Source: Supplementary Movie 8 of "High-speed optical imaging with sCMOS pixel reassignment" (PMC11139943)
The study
The authors built sHAPR, in which a fibre bundle rearranges a 20 × 40 pixel image into a thin strip so that an sCMOS camera on an epifluorescence microscope can run at up to 25.6 kHz. They test it on flowing cells, cardiomyocytes and neurons.

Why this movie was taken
It shows a cultured rat hippocampal neuron (labelled Neuron 1; 21–28 days in vitro) loaded with the calcium dye Fluo-4 (brighter when calcium rises) and given electrical field pulses (30 V, 300 ms). Three sequences follow one another: raw widefield fluorescence at 100 Hz; a map of fluorescence contrast before versus after stimulation, down-sampled to make a mask that hides background; then masked high-speed data from 25.6 kHz recordings, averaged over at least ten stimulations. The last shows a curve fitted to each pixel, not raw signal. Its colour bar is normalised F/F0, from 0 (black) through several colours to 1 (white). It has a clock in ms and plays at 0.004x. Objective (40× or 100×) and movie scale are not stated.

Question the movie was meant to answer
How does the calcium signal change across the neuron over time after stimulation, and is there any spatial pattern?

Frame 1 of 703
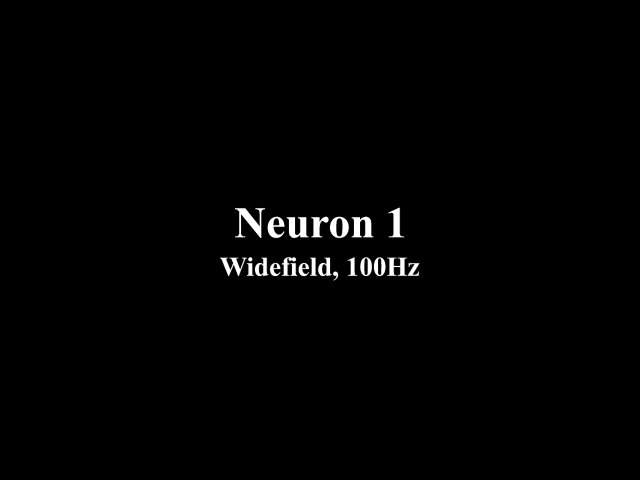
The system is a mature rat hippocampal neuron, three to four weeks in culture, an age by which such cells usually carry branched dendrites, an axon and working synapses. At rest, pumps and exchangers hold its cytosolic calcium near 100 nM, more than ten-thousand-fold below the level outside. Depolarisation opens voltage-gated calcium channels in the soma and neurites, and calcium runs in within milliseconds; NMDA receptors and release from the endoplasmic reticulum can add to it. Buffers, pumps, exchangers and mitochondria then clear it more slowly. Fluo-4 brightens as it binds this calcium, so it reports the consequence of electrical activity rather than voltage itself, with some lag from binding and buffering.

The field pulse should depolarise membrane according to its orientation in the field, and probably triggers action potentials that spread through the cell. The experiment asks whether calcium then rises everywhere together or earlier in some regions, which could reflect channel density, the surface-to-volume ratio of thin neurites versus soma, or spread of excitation.

The neuron's state cannot be judged yet: this frame is only the title announcing the 100 Hz widefield sequence, with no cell shown, so neither resting calcium nor a response can be read.

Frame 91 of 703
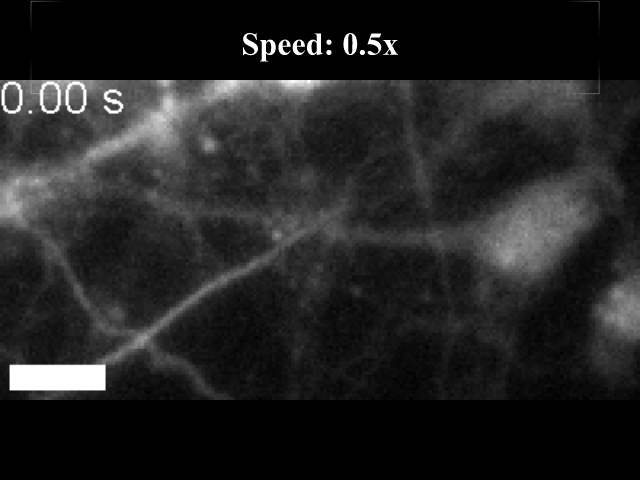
The neuron comes into view at 0.00 s as part of a network, probably at rest before the pulse, though the frame does not mark when stimulation falls. A plump cell body sends a tapering process, probably its main dendrite, toward the middle of the field, where it meets a straight neurite and several thinner ones. A second cell body lies beside it, and a thick, bright process with branch points runs along the opposite side. Because neurites cross here, excitation could reach this cell through synapses as well as directly from the field, although contact in the image does not prove a synapse.

Fluo-4 already glows in the somata and thick processes, but this need not mean high calcium: in widefield, a thicker cell stacks more dye along the light path, and loading differs between cells. Only a change from this starting level will report calcium entry; no response can be read from this single time point.

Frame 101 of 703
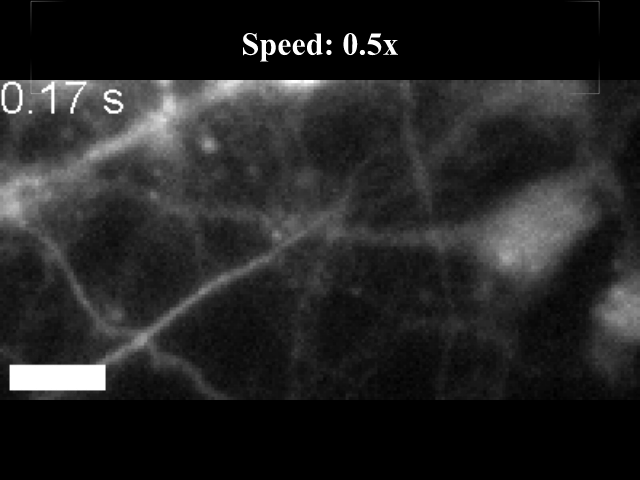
The neuron and its neighbours stay at baseline through the first 0.17 s: Fluo-4 in the cell body, its main process and the crossing neurites varies no more than the flicker between neighbouring frames, and no region brightens and stays bright. Calcium leak into the cytosol is therefore probably balanced by extrusion and uptake into stores.

This steadiness is informative, because in other neurons a burst of action potentials raises dye fluorescence within tens of milliseconds and takes hundreds of milliseconds or longer to decay, so a sizeable transient in this interval should still be visible. Its absence supports the earlier guess that the pulse has not yet arrived, and suggests that the network is not firing a strong spontaneous burst. A lone spike, or a small local entry in a thin neurite or spine, could still be lost in the noise.

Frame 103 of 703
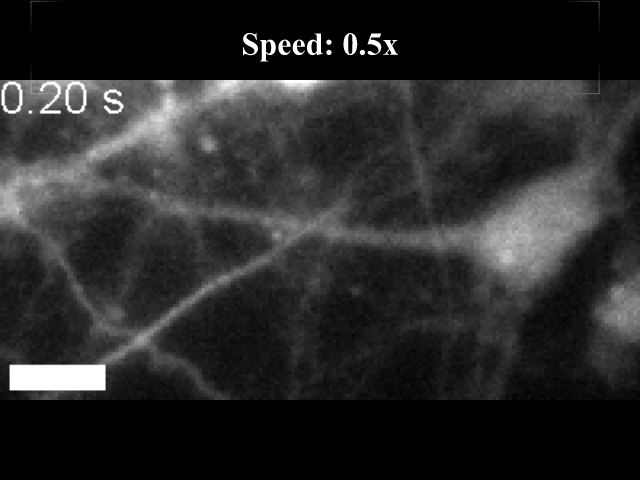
The neuron now fires its calcium response: between 0.17 and 0.20 s, Fluo-4 brightens through its cell body and along its main dendrite, which now stands out beyond the crossing point, and fainter processes leaving the soma's other sides emerge too. The pulse has probably just arrived, though nothing marks it and a spontaneous burst is not excluded.

The likely cause is action potentials invading the dendrites and opening voltage-gated calcium channels along their length. Buffered calcium diffuses only a few micrometres in 30 ms, so entry at the soma alone could not fill a dendrite several soma lengths long. The response is uneven: the proximal dendrite and the soma at its base have gained nearly half of their resting signal, the soma's centre only about a fifth. Entry at the surface would leave the deep soma behind in this way. The soma's margin and the dendrite have both risen by this time, so which of them led cannot be told.

The neighbouring cell body, the straight neurite and the thick bright process gain only about 2-8%, which argues against a lamp or focus artefact and suggests that these cells were excited less, or that their strong resting dye signal masks a small rise.

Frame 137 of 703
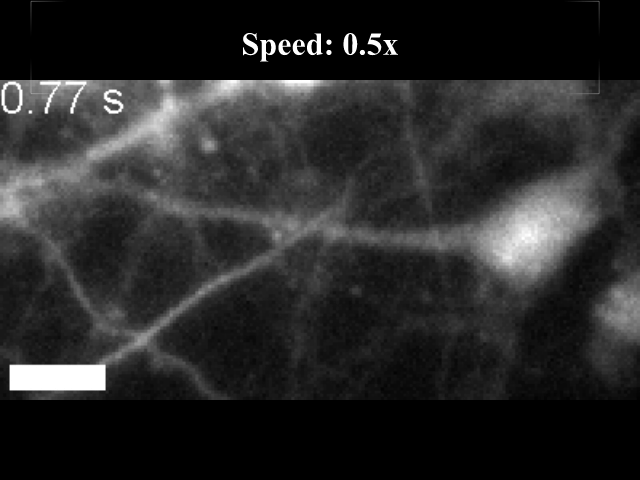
The neuron's compartments now part ways: calcium keeps building only in the soma's centre, while the rest of the soma and all the neurites begin to clear it. Fluo-4 peaks near 0.23 s along the dendrite, its side branch, the thin processes and most of the soma's margin, then declines, with roughly 60-75% of the rise left by 0.77 s. The centre instead climbs steeply to about 0.5 s and stays near its highest level to 0.77 s. If the 300 ms pulse began near 0.17-0.20 s, calcium is already falling at the membrane while the pulse lasts, so most entry probably came from a spike or short burst near its onset rather than from steady entry throughout.

The rising centre is a compact oval covering about a quarter of the soma, which suggests the nucleus filling from the cytosol around it. In other cultured hippocampal neurons, nuclear calcium rises last, its influx peaking about 0.6 s after onset against 0.2 s in cytosol (PMC9795003). Greater thickness there would enlarge the signal but not make it rise while its surroundings fall. Release from deep stores could also contribute, and no nuclear marker confirms the site. The neighbouring soma and crossing neurite still change little.

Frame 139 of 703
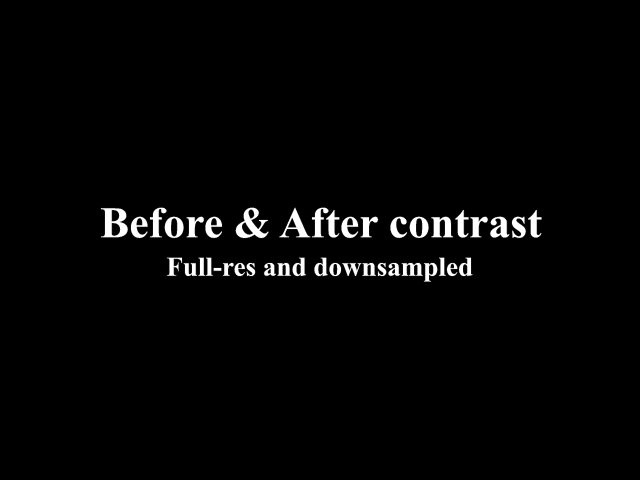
The neuron is out of view here: a title introduces the before-and-after contrast map, so its calcium cannot be followed past 0.77 s. The soma was still bright then, which leaves its recovery to rest unseen; pumps and exchangers probably had much calcium left to clear.

The map addresses a different question, namely which parts of the network took up calcium. Comparing fluorescence before and after stimulation should largely remove the resting dye signal that made the thick process and the straight neurite bright throughout. If those cells were barely excited, they should fade from the map while the responding soma and its dendrite remain; if strong resting dye was masking a rise, some of them should reappear. A contrast map discards timing, however, so it cannot say whether soma or dendrite led.

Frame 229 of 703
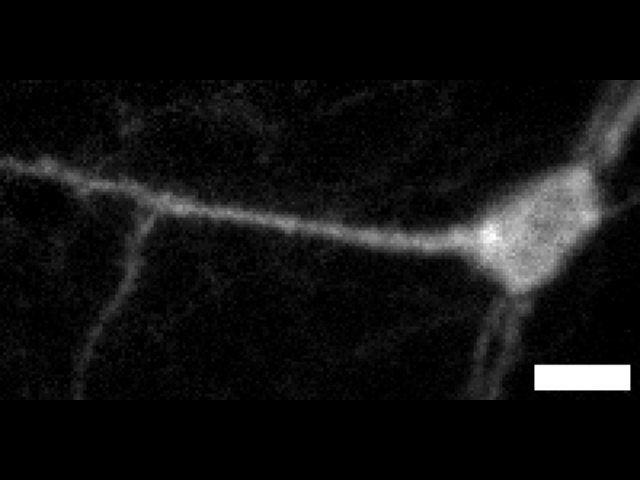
The neuron's calcium response takes in most of its visible arbor: the contrast map retains the cell body, the main dendrite across the field with a side branch, and thinner processes leaving the soma's other sides. Entry along the dendrites, probably through voltage-gated channels opened by invading spikes, fits this reach better than entry at the soma alone. The neighbouring soma is absent and no other process is as strong as it was at rest, so most of that glow was probably resting dye in weakly excited cells. The side branch could still be a responding neurite that crosses here.

Within the soma, contrast peaks at the dendrite's base and is slightly lower in the centre than around it. The pattern matches the gain in brightness at 0.23-0.27 s, before the centre had filled, so a nucleus lagging the cytosol would explain the weaker centre; greater central thickness alone would not. The hot spot need not mark dense channels or calcium stores: relative to its resting signal, that spot rose by about 70%, much like other parts of the soma's margin, so more dye-filled cytoplasm or an overlapping process probably accounts for much of it. The map carries no timing.

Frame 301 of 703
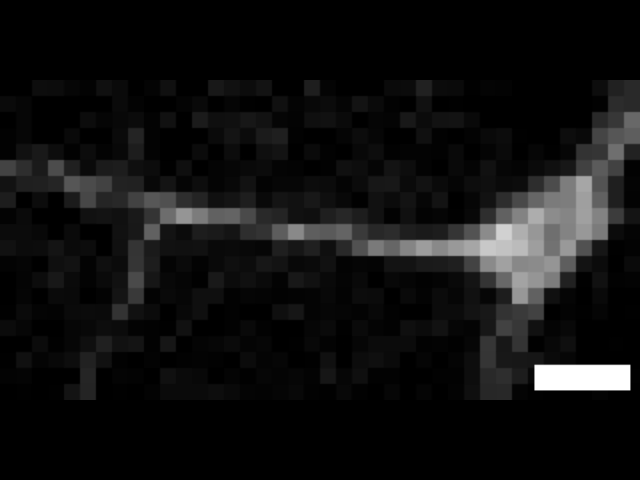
The neuron itself has not changed: the same contrast map is now averaged into coarse pixels matching the high-speed recording, so no new calcium has entered or been cleared. What matters is which compartments can still be told apart. The soma spans several pixels and keeps its strongest response at the dendrite's base and its slightly weaker centre, so a lag between cytosol and a possible nucleus could still show up. The main dendrite is only one or two pixels wide, so membrane-near entry and deeper cytosol blend, and spines cannot be resolved.

The dendrite now looks patchy where the finer map was nearly continuous, most likely because it straddles pixel boundaries; these patches should not be read as calcium-channel clusters. The side branch and the paired processes leaving the soma are weak and partly merged, barely above the scattered background in places, so a mask may drop them, and their absence later would not prove that they failed to respond.

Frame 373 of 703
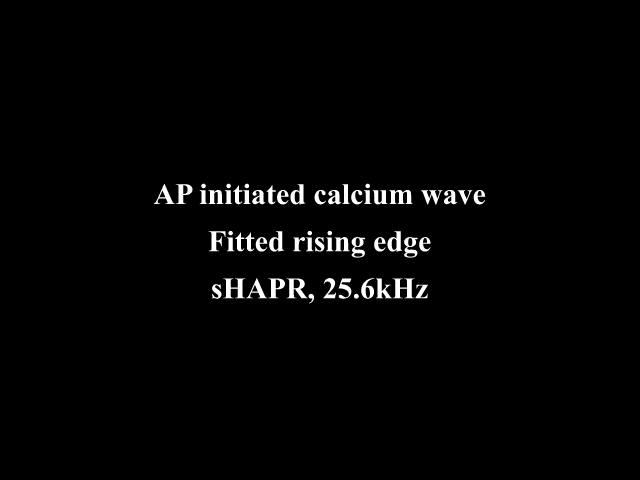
The neuron is out of view again, so nothing new can be read about its calcium. The title introduces the fitted rising edge, the phase when entry outpaces buffering and extrusion, so the faster dendritic clearance seen earlier will probably not be tested.

"AP initiated calcium wave" is the authors' reading; the movie shows no voltage. Two processes could make calcium rise in sequence. In cortical pyramidal cells, a spike runs back along the dendrite at about 0.4-0.7 m/s (PMC3812867), crossing 100 µm in a fraction of a millisecond and opening calcium channels as it passes. A regenerative wave of release from the endoplasmic reticulum usually travels near 100 µm/s, and at about 1 mm/s in one dendrite model (PMC6045568), so it would take roughly 0.1-1 s. Lags of a millisecond or so would therefore favour spike-driven entry, although differences in surface-to-volume ratio or Fluo-4 binding could also stagger the rise without any travelling signal. At 25.6 kHz, samples fall every 39 µs, but averaging and curve fitting hide trial-to-trial variation.

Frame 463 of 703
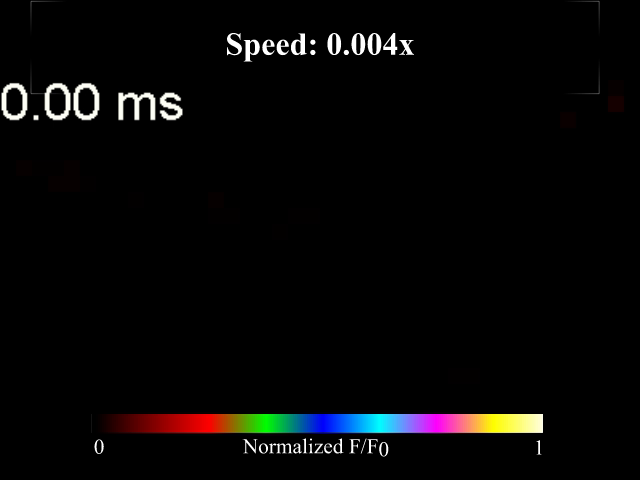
The neuron sits at the start of its rise, with calcium entry not yet detectable across nearly all of its responding membrane: at 0.00 ms almost every mapped point is at or close to zero on the normalised scale. Zero here means the foot of the fitted curve, with calcium at its resting level, not absent. Whether 0.00 ms is the pulse onset or a later point is not stated, so the delay from depolarisation to channel opening cannot be read.

A few points are already above zero, by only a few hundredths at most. They lie along the main dendrite, most of them toward its far end, and on the process opposite it, with none on the soma. They form no continuous front, so they do not yet show where excitation begins. They could be sites of earlier entry, but the long foot of a shallow curve fitted to a weak, noisy signal is at least as likely. If each point is scaled to its own maximum, which is probable but unstated, later differences will report timing, not how much calcium entered.

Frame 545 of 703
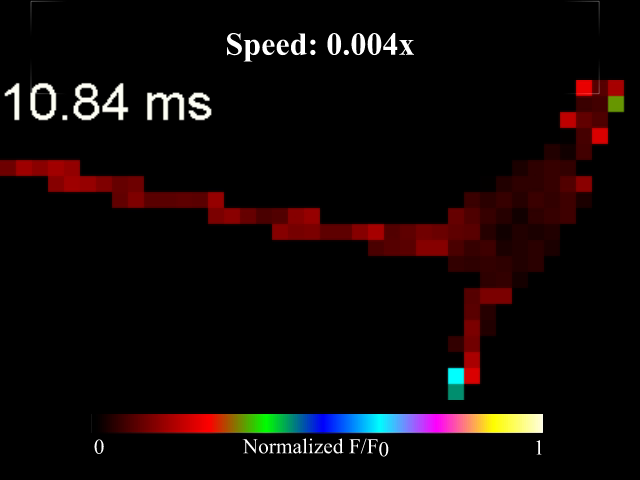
The neuron's main dendrite appears to lead while its soma is only beginning to rise. By 10.84 ms the dendrite stands at roughly 0.1 of full scale along its visible length, whereas most of the soma is near 0.04 and parts of its interior are lowest. Within the dendrite the far end reaches a tenth about 1 ms before the part near the soma. The end of the process below the soma is furthest ahead, above half scale, and a few points on the process at the soma's opposite side also lead. The side branch that responded in the contrast map is not included here, so its timing is unknown.

Thin neurites could fill first because channels line much membrane around little cytosol. However, each point follows a smooth symmetric S-shaped curve, and a slow, shallow curve leaves zero early even if its middle comes no sooner, so this lead may reflect a slower rise rather than an earlier start.

No sharp front sweeps along the dendrite. A slow store-release wave would advance only from about one to ten micrometres in this time, so it does not explain a rise along the whole length. Some points on the short processes lag their immediate neighbours by several milliseconds, so noisy fits probably exaggerate the extremes.

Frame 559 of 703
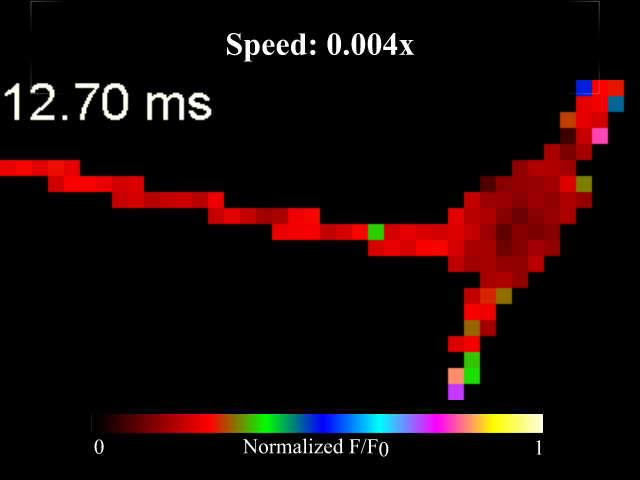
The neuron's fitted calcium signal now rises more steeply everywhere at once, and the soma begins to close on the main dendrite. Between 10.84 and 12.70 ms most of the soma climbs from roughly 0.04 to 0.15, while the dendrite goes from about 0.1 to 0.2-0.25. The soma now stands where the dendrite stood about 1 ms earlier, and its lag is shrinking: it reaches a tenth of full scale 1-2 ms after the dendrite but a fifth well under 1 ms after it.

The dendrite's base stays ahead of the soma's interior, where the slowest points lag near 0.1; most of the soma's margin leads the rest of its interior only slightly. Entry at the plasma membrane would produce this order, perhaps reinforced by a nucleus. Buffered calcium diffuses well under a micrometre in 2 ms, so the central rise is probably cytosol above and below the middle seen in projection.

Still no front travels along the dendrite, favouring near-synchronous channel opening. Isolated points on the short processes race to about 0.8 beside neighbours near 0.25; so sharp a contrast within one thin neurite probably reflects noisy fits at least partly.

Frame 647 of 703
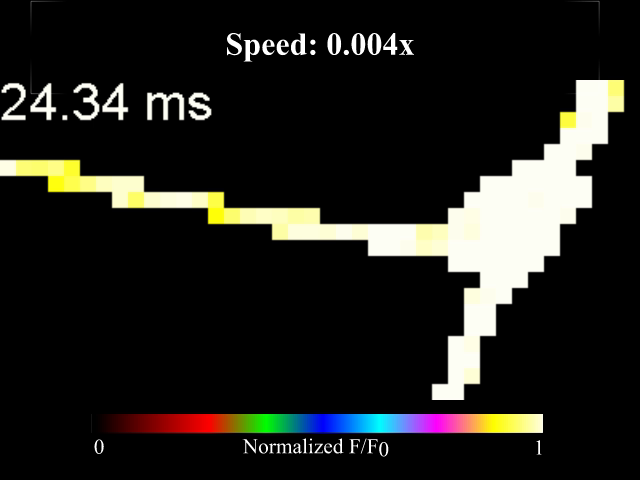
The soma overtakes its main dendrite because its fitted signal climbs more steeply. The two are nearly level, around 0.4, at 14.57 ms. By 16.67 ms most of the soma reads 0.65-0.8 against 0.5-0.6 in the distal dendrite; by 20.37 ms the soma is almost at full scale, and at 24.34 ms it has levelled off while much of the distal dendrite is still at 0.9-0.97. The soma passes its midpoint at about 14.6 ms at its margin and 15.2 ms inside, as expected for entry at the surface. The slowest inner points shift place during the rise, so they do not outline a nucleus.

Midpoint order reverses the order seen at the foot: the dendrite near the soma passes half scale at about 15.2 ms and its far part at about 16.0 ms, patchily, so no clean wave speed follows. With a symmetric fitted curve, the far dendrite's early start and late finish are one property, a slope roughly half the soma's. Channels may open less synchronously there, or spikes may arrive with more jitter across averaged trials; a weak signal could also flatten the fit. Fluo-4 saturation in the soma is unlikely, since it brightened by well under twofold in the widefield sequence.

Full scale is each fit's probable plateau, not necessarily peak calcium: the soma's centre kept brightening for hundreds of milliseconds there.

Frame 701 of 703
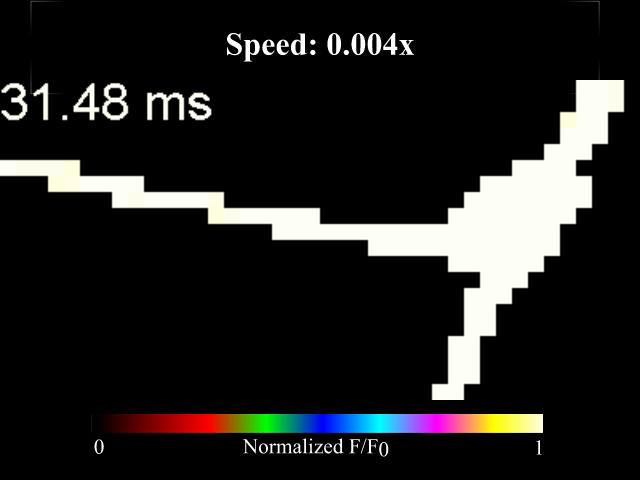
The neuron finishes its fitted rise, and its distal dendrite is the last part to level off. The soma has been at its plateau since before 24.34 ms, when much of the distal dendrite still read roughly 0.9-0.97. The remaining gap closes ever more slowly and has nearly vanished by 31.48 ms. Entry may be coming into balance with buffering and extrusion, but a fitted curve that levels off would also look like this.

The slowest points mostly sit where the dendrite crosses from one image row to the next, and they brighten in place. Shared, weak signal and shallow fits therefore explain them better than local channel differences or an arriving wave.

Overall, the dendrite leaves zero first and finishes last, while the soma climbs most steeply and passes half scale about a millisecond before the far dendrite, all within about 30 ms. The early start and late finish both follow from the dendrite's shallower curve and need not mean that calcium entered there first. This favours nearly synchronous, probably spike-driven entry with local differences in kinetics or in fit quality. Clearance is not shown, and equal plateaus do not mean equal calcium.

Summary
The neuron holds cytosolic calcium low at rest. Depolarisation probably opens voltage-gated channels along soma and dendrites, and Fluo-4 reports the calcium that enters. In the widefield sequence, the cell stays at baseline to 0.17 s, and then soma and main dendrite brighten by 0.20 s, the soma's centre least. The dendrites and most of the soma's margin peak near 0.23 s and then decline, keeping roughly 60-75% of their rise at 0.77 s. A compact central zone of the soma instead climbs to about 0.5 s and stays high. The contrast map keeps this cell and largely removes its neighbours, whose glow was probably mostly resting dye.

In the averaged, fitted high-speed sequence, the main dendrite is at about 0.1 of full scale at 10.84 ms and most of the soma near 0.04, a lag of 1-2 ms. They draw level near 14.57 ms. The soma is ahead by 16.67 ms and near plateau by 20.37 ms; the distal dendrite levels off last, by 31.48 ms. Near-synchronous, spike-driven entry with local differences in kinetics fits best.

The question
The movie answers this partly. Calcium rises almost everywhere within about 30 ms. The spatial pattern is mainly one of steepness: the soma climbs about twice as steeply as the distal dendrite, and its margin passes half scale slightly before its interior (frames 545, 559, 647, 701). By midpoint, the soma and nearby dendrite (about 14.6-15.2 ms) precede the far dendrite (about 16.0 ms), whereas at the foot the far dendrite leads. Frames 103 and 137 show the slower course, in which only the soma's centre keeps rising while everything else declines.

No continuous front travels along the dendrite, so the "calcium wave" in the title is not demonstrated as propagation. Nor is its trigger: voltage is not measured and pulse onset is not marked. Each point follows a symmetric S-shaped curve, which ties an early start to a late finish, and probable self-scaling hides calcium amount. In the unfitted 40-trial average of the same neuron (Supplementary Movie 7), dendrite and soma margin brighten within about a millisecond of each other and the far dendrite shows no clear lead, so its early start here is probably partly a product of the fit. The side branch is left out of the high-speed map.

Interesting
First, the distal dendrite rises more gradually than the soma. Less synchronous channel opening, jitter between averaged trials or a weak signal could cause this; dye saturation in the soma is unlikely because its signal rose by well under twofold. Confidence is moderate for the shallower slope and low for the cause. It may not be general: in the paper's second neuron (Supplementary Movie 9) the dendrites reach plateau before the soma's interior. Unfitted traces with trial-by-trial timing, a faster, lower-affinity dye and simultaneous voltage imaging would test it.

Second, an oval covering about a quarter of the soma keeps brightening after its surroundings decline, probably calcium entering the nucleus, where it could influence transcription. Nuclear calcium also rises last in other cultured hippocampal neurons (PMC9795003), and uncaging work found no measurable barrier at the nuclear envelope (PMC1950097). Confidence is moderate, since thickness cannot produce a different time course but deep stores could. The fitted sequence ends too early to test this. A nuclear marker with confocal imaging, or a nucleus-targeted indicator, would decide.

Third, neighbouring cells respond little although they share the field and their neurites cross: the adjacent soma changes by a few per cent or less, against about 55% in this soma. Response size also varies widely between somata in a larger stimulated field (Supplementary Movie 6). They may have higher thresholds, an unfavourable orientation or weak synaptic drive, or be glia. Confidence is high that their response is smaller, low on why. Rotating the field, blocking synapses, identifying the cells and calibrating dye with ionomycin would separate these.

